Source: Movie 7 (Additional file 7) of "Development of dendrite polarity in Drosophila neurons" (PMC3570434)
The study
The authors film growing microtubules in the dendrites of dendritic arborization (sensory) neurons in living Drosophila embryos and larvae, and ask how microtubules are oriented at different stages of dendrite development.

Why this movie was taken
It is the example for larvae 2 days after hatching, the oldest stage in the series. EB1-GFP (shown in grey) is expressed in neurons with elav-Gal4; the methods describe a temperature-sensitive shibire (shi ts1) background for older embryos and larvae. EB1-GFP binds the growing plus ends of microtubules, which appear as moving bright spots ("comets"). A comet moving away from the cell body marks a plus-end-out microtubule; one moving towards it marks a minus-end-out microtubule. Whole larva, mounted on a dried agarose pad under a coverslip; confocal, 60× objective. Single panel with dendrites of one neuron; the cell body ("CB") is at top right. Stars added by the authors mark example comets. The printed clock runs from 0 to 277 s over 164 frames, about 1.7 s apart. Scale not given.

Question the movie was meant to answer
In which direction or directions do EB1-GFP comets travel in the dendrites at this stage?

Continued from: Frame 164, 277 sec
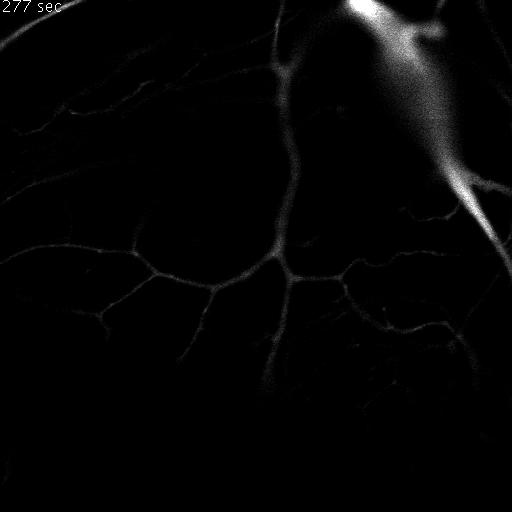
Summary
This sensory neuron maintains a branched dendrite arbor on microtubules that grow inside it throughout the movie. EB1-GFP binds growing plus ends, so a comet's direction reports microtubule polarity, which tells kinesin and dynein which way to carry cargo. The starred comets move toward the cell body in the trunk (6 to 17 s) and through a branch point in a side dendrite (27 to 53 s). Many unstarred comets do the same, about ten at once between 91 and 127 s, in the trunk, both sides of the lower fork and most side dendrites.

The body wall moved at about 59, 136, 158 and 238 s and focal depth changed repeatedly, so apparent losses and gains of twigs (83, 161, 277 s) were focus changes, not retraction or growth. Comets resumed the same course after each disturbance. Trunk and main branches kept their layout through 277 s.

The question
Comets travel overwhelmingly toward the cell body. At least thirty separate comets could be followed inward, and none moved outward in the trunk or the main dendrites on either side of its lower fork, so microtubules there are minus-end-out. Exceptions are few and in fine dendrites. Two out-of-focus spots moved outward in the arm curving down from the fork left of the trunk (51 to 124 s and 230 to 267 s); they may be plus-end-out if that arm belongs to this arbor. Comets in an upper-left hairpin moved away from the trunk but probably along the route to the soma. The pattern fits earlier work at a similar stage, where 53 of 55 dendritic comets moved toward the cell body (PMC1868948).

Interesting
1. Comets passed forks toward the soma in at least six cases, such as the outer left fork at about 190 s, and none was seen turning outward there. Kinesin-2 with APC and EB1 may steer them (PMC5940173). Confidence in the direction is high, in the cause low. Test: score passages with and without kinesin-2 or APC knockdown.

2. The outward runs lie in a fine side arm. In other work on highly branched class IV neurons, comets grow outward more often in short terminal dendrites (PMC11128279). Confidence is low, because focus and wiring are uncertain. Test: trace the arm in z-stacks with a membrane marker while imaging EB1-GFP.

3. I saw no clear branch growth or retraction in 277 s despite constant polymerization, so microtubule growth here may maintain dendrites rather than extend them. Confidence is moderate for main branches, low for twigs. Test: film a membrane marker for an hour, with and without microtubule destabilization.

